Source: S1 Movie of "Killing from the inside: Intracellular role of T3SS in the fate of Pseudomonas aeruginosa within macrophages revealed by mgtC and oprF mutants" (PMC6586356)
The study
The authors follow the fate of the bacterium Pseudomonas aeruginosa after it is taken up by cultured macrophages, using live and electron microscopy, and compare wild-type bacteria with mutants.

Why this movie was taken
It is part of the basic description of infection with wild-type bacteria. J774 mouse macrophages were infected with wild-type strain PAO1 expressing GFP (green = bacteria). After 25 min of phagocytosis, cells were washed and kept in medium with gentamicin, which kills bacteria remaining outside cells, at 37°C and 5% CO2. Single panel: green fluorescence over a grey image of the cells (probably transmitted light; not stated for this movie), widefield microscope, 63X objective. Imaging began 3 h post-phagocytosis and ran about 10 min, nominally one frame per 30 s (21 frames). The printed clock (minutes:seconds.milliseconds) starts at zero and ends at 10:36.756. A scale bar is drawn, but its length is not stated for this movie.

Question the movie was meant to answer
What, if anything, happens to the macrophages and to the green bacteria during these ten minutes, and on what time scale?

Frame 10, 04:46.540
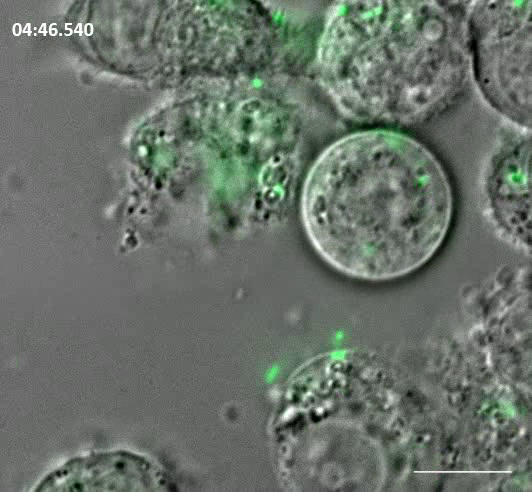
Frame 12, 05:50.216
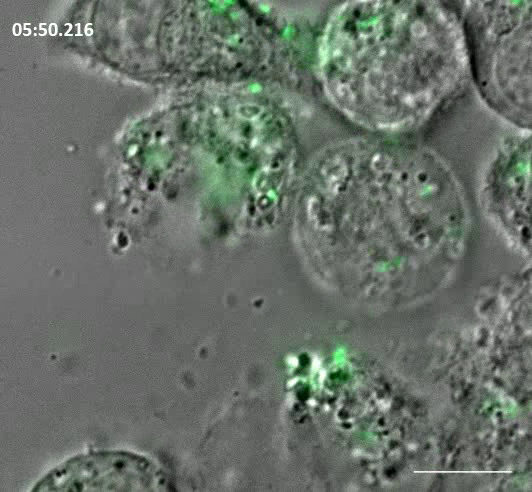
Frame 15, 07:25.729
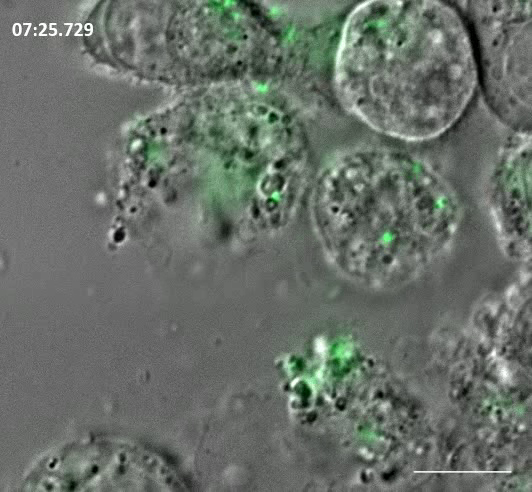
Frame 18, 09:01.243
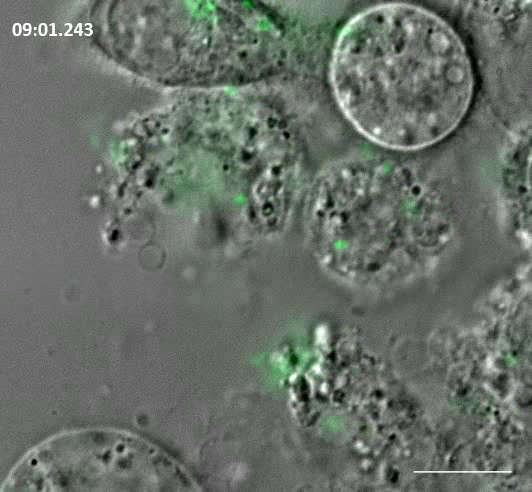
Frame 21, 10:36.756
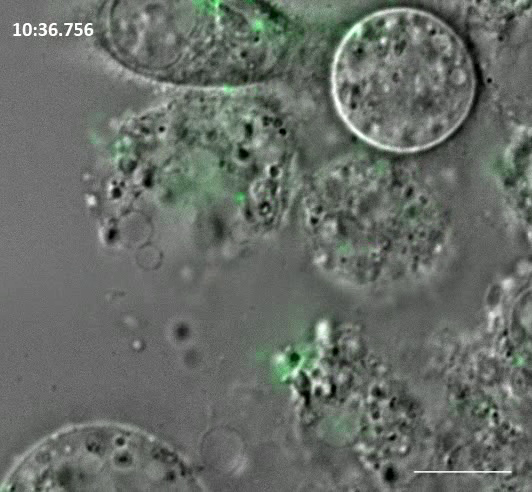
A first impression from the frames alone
GFP spots look brighter just after the host cell lyses, perhaps because acidic vacuoles neutralise. Seen: the lower spot in the round neighbour is faint at 05:18, resolves into short rods at 05:50 and is a compact bright spot from 06:22 to 08:29, while GFP over the whole movie fades. GFP in the lower central cell's cluster is also strong at 05:18, after that cell lysed by 04:46. Established: common GFP variants are partly quenched at acidic pH and recover quickly when neutralised. Inference: lysis, or leakage of the vacuole membrane, may bring bacteria from an acidic phagosome to neutral medium, making the GFP jump a readout of compartment state. Focus is a strong rival: the lower spot was also bright early and dimmed at 02:39, when the image changed generally.

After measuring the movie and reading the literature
Bacterial glow jump at lysis: probably focus
One green bacterial spot brightened when its macrophage burst, but it had been as bright five minutes earlier in the intact cell, and the rise was not shared by every bacterium or every bursting cell, so shifting focus and overlap are a likelier cause than a change in acidity, although this recording cannot prove it.

What cannot be tested comes first. A rise in GFP because an acidic bacterium meets neutral medium needs a z-stack, a pH-insensitive marker and an acid dye. This movie has none; it is one 8-bit, partly clipped overlay. My own test of plain defocus also failed: simulated blur keeps 80-87% of the light, while the dim spot held about 40%.

What is seen is narrower. I followed three cells through lysis. In the round neighbour the named lower spot rises about threefold between 05:18 and 06:22. But that follows a dip. At time zero it was as bright, and it lost four fifths of its signal by 02:39 while the cell was intact. It was mostly broader when dim. The burst moved it about 25 pixels, and at 05:50 two green peaks are visible whose sum is close to the single spot 30 s later. That two-rod reading rests on one compressed frame and the second peak is weak in raw green.

The acid reading predicts that other bacteria should join in. The right-hand spot of the same cell does not rise. In the lower central cell the brightest site is flat and then fades, so the comparison in the original observation is strong signal, not a gain. The first cell goes the other way: its three brightest spots rise 1.5-fold in the lysis frame, for one frame, as its contents rearrange, and its whole-cell score is just outside the control range. Thus 2 of 3 cells brighten, 1 of 3 lastingly. A spot in an intact cell also gained 1.7-fold in one interval, so lysis is not needed for such changes.

Other evidence against my reading: from frame 1 to 4 the spot halved without widening, and after correction for fading it ends 2.2-2.4 times above its start. A second rod could supply that, but so could a true gain. The correction may be too strong, since one remnant spot hardly faded.

The paper reports fast lysis and apparent release and shows vacuolar, lysosome-like and cytosolic bacteria, but no GFP change at lysis in the parts read. The nearest opened study, PMC3776860, maps PAO1 in acid vacuoles without this readout. I favour focus and overlap at about 65%, with the acid reading untested, weakly placed and not excluded.

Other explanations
1. Acidic vacuole neutralised at lysis, GFP dequenched (about 12%). FOR: rise at lysis in 2 of 3 cells; flux deficit beyond blur; bleach-corrected level above f1; LysoTracker-positive bacteria exist (S3 Fig) and lysosome-like vacuoles at 3 h (Fig 2C); plasmid is GFPmut2, whose pH sensitivity was not checked here. AGAINST: no rise in the right-hand spot of the same cell; a fall in the lower cell; the spot was equally bright in the intact cell; the first cell's rise lasted one frame; an intact cell shows a comparable jump. Untested: bacterial internal pH. Bacteria already in the cytosol would not respond, and the paper scores cytosolic access in about 22% of wild-type-infected cells (Fig 8B), so unresponsive spots weaken but do not exclude this.
2. Another bacterium moved into the plane, not the same spot (about 18%, separate from refocusing of the same one). FOR: 25-px jump, 30 s gaps, two peaks at f12. AGAINST: nothing direct.
3. Codec, clipping or channel offset as sole cause (about 5%). FOR: chroma block pattern changes at f13; clipping at f13-17. AGAINST: brightness lasts five frames; clipping lowers, not raises, the measured gain.
4. New GFP synthesis: 30-60 s is too short (established knowledge).

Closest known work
Nearest opened: PMC3776860 (passages): GFP-expressing PAO1 in epithelial cells with LysoTracker; ExoS lowers occupancy of acid vacuoles. Same bacterium and compartment question; the passages read do not use GFP intensity as a pH readout or follow lysis. What would be new is GFP brightness reporting vacuole opening at lysis, which this movie does not establish.
PMC6586356 (source, opened): same movie; lysis, release and acid compartments, no GFP jump found.
PMC9040869 (opened passages): ratiometric pH-GFP with LysoTracker in M. tuberculosis; bacteria held a constant internal pH in acid compartments; a proper sensor, different organism, no lysis jump.
PMC4397060 (opened passages): Salmonella cytoplasm acidifies in the macrophage vacuole, prevented by bafilomycin; makes the mechanism plausible; different organism and a DNA FRET sensor.
PMC9900177 (opened passages): S. aureus GFP lost in neutrophils through oxidants; different cause.
Abstracts only: PMC9765609, PMC12339937, PMC12535197. Eight searches showed no report of a P. aeruginosa GFP jump at macrophage lysis; limited.

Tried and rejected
Frame-wide brightness jump: rejected, mean green falls 8.26, 8.12, 7.27 over f11-13. Pure defocus of one rod with conserved flux: tested and failed. Codec refresh or clipping as sole cause: unlikely. Clipping as the cause of the f1-f4 dimming: little support, almost no pixels clipped at f3-5, although the core grey rises at f4. Whole-cell integration: 2 of 3 within control spread, 1 marginal. Mean of three brightest spots per cell: rises in first and neighbour cells, falls in lower; the top-left control gave no result (zeros, channel processing at the frame edge or threshold) and was not used. Automatic tracking missed the spot at f18 and f21 because green is displaced; those were excluded or re-measured. Control cells at the edge or near neighbours make the fading correction rough; one already-lysed remnant spot hardly faded from f8 to f17 (9,352 to 8,354), so the correction may be too strong for spots.

